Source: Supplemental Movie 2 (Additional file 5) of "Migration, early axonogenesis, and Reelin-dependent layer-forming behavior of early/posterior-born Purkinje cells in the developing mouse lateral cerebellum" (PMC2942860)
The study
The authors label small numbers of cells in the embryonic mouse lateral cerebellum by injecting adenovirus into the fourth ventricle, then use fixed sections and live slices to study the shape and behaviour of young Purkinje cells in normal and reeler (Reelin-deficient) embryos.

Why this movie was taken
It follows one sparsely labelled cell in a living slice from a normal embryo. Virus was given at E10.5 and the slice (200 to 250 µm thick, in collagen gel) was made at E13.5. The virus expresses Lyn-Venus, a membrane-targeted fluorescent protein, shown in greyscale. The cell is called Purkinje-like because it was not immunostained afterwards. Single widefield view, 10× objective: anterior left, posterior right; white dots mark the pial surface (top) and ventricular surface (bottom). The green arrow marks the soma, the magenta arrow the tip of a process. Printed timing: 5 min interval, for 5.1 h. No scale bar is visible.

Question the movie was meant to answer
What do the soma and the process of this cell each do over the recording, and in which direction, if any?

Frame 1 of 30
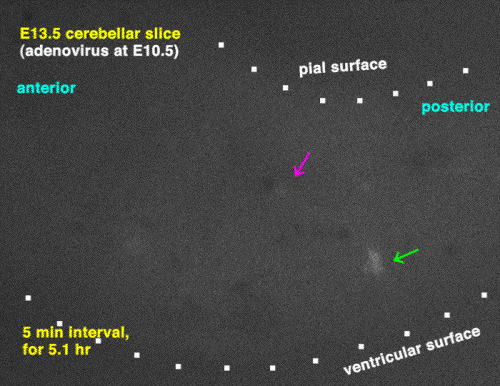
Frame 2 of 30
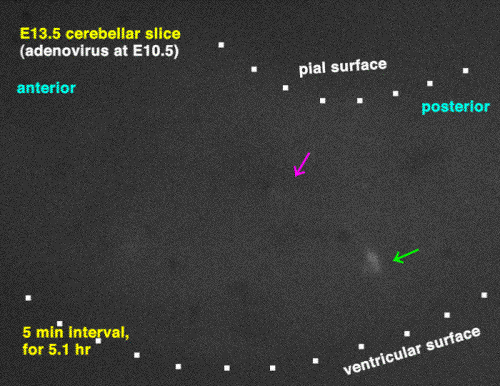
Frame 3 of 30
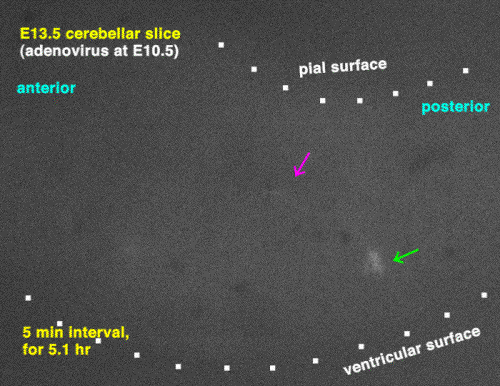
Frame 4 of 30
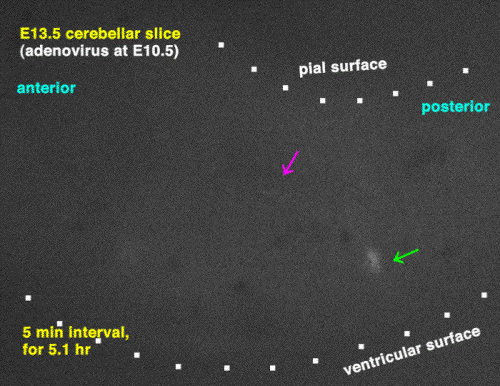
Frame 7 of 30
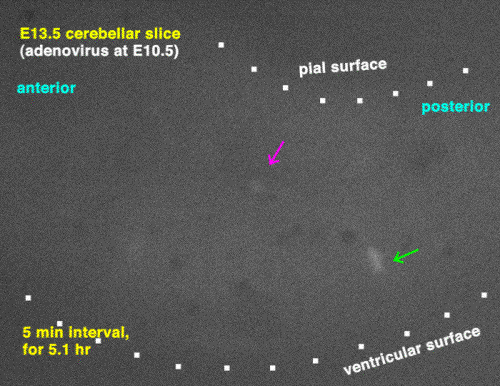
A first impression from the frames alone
The process lengthens anteriorly while the soma stays parked. In the sheet frames (to frame 11) the soma keeps its radial level. The tip marker moves anteriorly by about an eighth of the wall thickness, and the faint patch beyond it moves by about a tenth. The earlier summary reports that the split persists to frame 30, with a marker advance of about three-tenths; those later frames are not in this sheet. The inference is axon-like outgrowth before or between somal steps. A leading process exploring ahead of a nuclear step would look the same over this window. The patch is barely above background and the marker was placed by the authors, so the tip result is weaker than the soma result.

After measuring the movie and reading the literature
Growing nerve process lengthens while cell body stays
In the one labelled cell of this embryonic mouse cerebellum slice, a thin process grows forward by about 60 micrometres while the cell body stays in place, exactly as the authors say in their movie legend and draw in Figure 5.

A young neuron that is still migrating can move its cell body and leading process together, or send out a process while the body waits. The first reader proposed that this cell does the second. The pixels agree, for 1 of 1 cell, and so does the paper.

Three things are untested and cannot be tested here: that the process is an axon, that the cell is a Purkinje cell, and that the soma moves before or after the recording.

After removing annotations and registering to dark spots in the tissue, averaging reveals a thin process ending in a small bright bulb. The bulb moves anteriorly and towards the pia by about 75 px, near three-tenths of the wall, or about 60 um by the scale bar of Figure 5E. Empty parallel corridors show no comparable advance. At the start, the path ahead of the bulb is indistinguishable from background; later it is brighter than all 18 displaced paths. The soma centroid shifts only 1-2 px, and tissue distortion cannot make the difference. So the process lengthens while the soma stays. Two results are less tidy: a second bead sometimes outshines the bulb, and the stretch nearer the soma fades in the last five frames.

That the process is an axon is a good inference. In fixed tissue 298 of 352 Corl2-positive cells carry neurofilament at E13.5, and tau appears then. A leading process exploring before a later somal step remains possible. Neither of the 2 other movies repeats the finding: in Supplemental Movie 1 soma and tip travel together at near-constant length, and in Supplemental Movie 3 the soma moves while the axon-like fibre is marked as fixed. A second cell in Additional file 4B does repeat it in stills.

The source paper reports all of this. The legend states it and Figure 5C-E plots the extension from a fixed soma. Nothing in the main finding is new. In cortical neurons too, axons extend before radial migration resumes.

One detail is not mentioned in the passages I read: the soma's long axis turns about 22 degrees towards the process, in odd and even frames alike, where tissue strain predicts 2. Both ends of the soma shift, yet a ventricular lobe also disappears and a turn in depth is possible. The tilt is seen; its cause is not. In one unstained widefield cell it is a footnote. I score the finding low because it is real, ordinary and already published by the authors.

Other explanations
(1) Leading-process exploration ahead of a later somal step, about 11%. For: identical over this window; the anterior process is called a leading process in one movie and axon-like in another. Against: the soma does not follow while the tip goes about 60 um, unlike the near-constant-length cell in Supplemental Movie 1. Untested: needs a longer recording.
(2) An existing dim process coming into focus, or a bead moving inside it, or another cell, about 3%. Against: no detectable signal ahead of the tip in frames 1-5, then a steady fill-in, with a line to the soma through frame 25. For: a second bead, and loss of the proximal line in frames 26-30, show that focus or brightness does vary; single-plane widefield cannot exclude it.
(3) Tissue drift or slice distortion, about 1%. Strain is too small.
(4) Marker placement only: rejected, the bulb moves without the marker.

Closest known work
PMC2942860 (source, opened): same cell, same observation, same explanation; nothing is left as new in the main finding. PMC4231986 (passages opened): multipolar cortical neurons extend axons before reorienting and resuming radial migration; same principle, different cell, and a multipolar soma. PMC2131750 (passages opened): extension of a leading process precedes somal translocation, and at destination somal migration and axon growth are uncoupled; motor neurons. PMC12539252 (passages opened): Purkinje trajectories by stereo-tracking; no soma-versus-tip live result in those passages. PMC11790904 (abstract only): leading-process extension raises membrane tension and induces somal translocation; bears on rival 1. Left as possibly new: only the soma's change of tilt in this one cell.

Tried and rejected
First soma window was misplaced; its soma numbers are discarded and redone. The 'most anterior point above z 3' measure was unstable because isolated noise peaks triggered it. Time per frame could not be fixed: matching tip positions to Figure 5E gives inconsistent frame spacing, so only a mean rate is given. Some block-matching shifts near repetitive dark spots look spurious. The idea that the tilt is only loss of the ventricular lobe is not sufficient by itself: both ends shift. Searches for soma tilt during axon extension found no close match in titles and abstracts, which is weak evidence of absence.

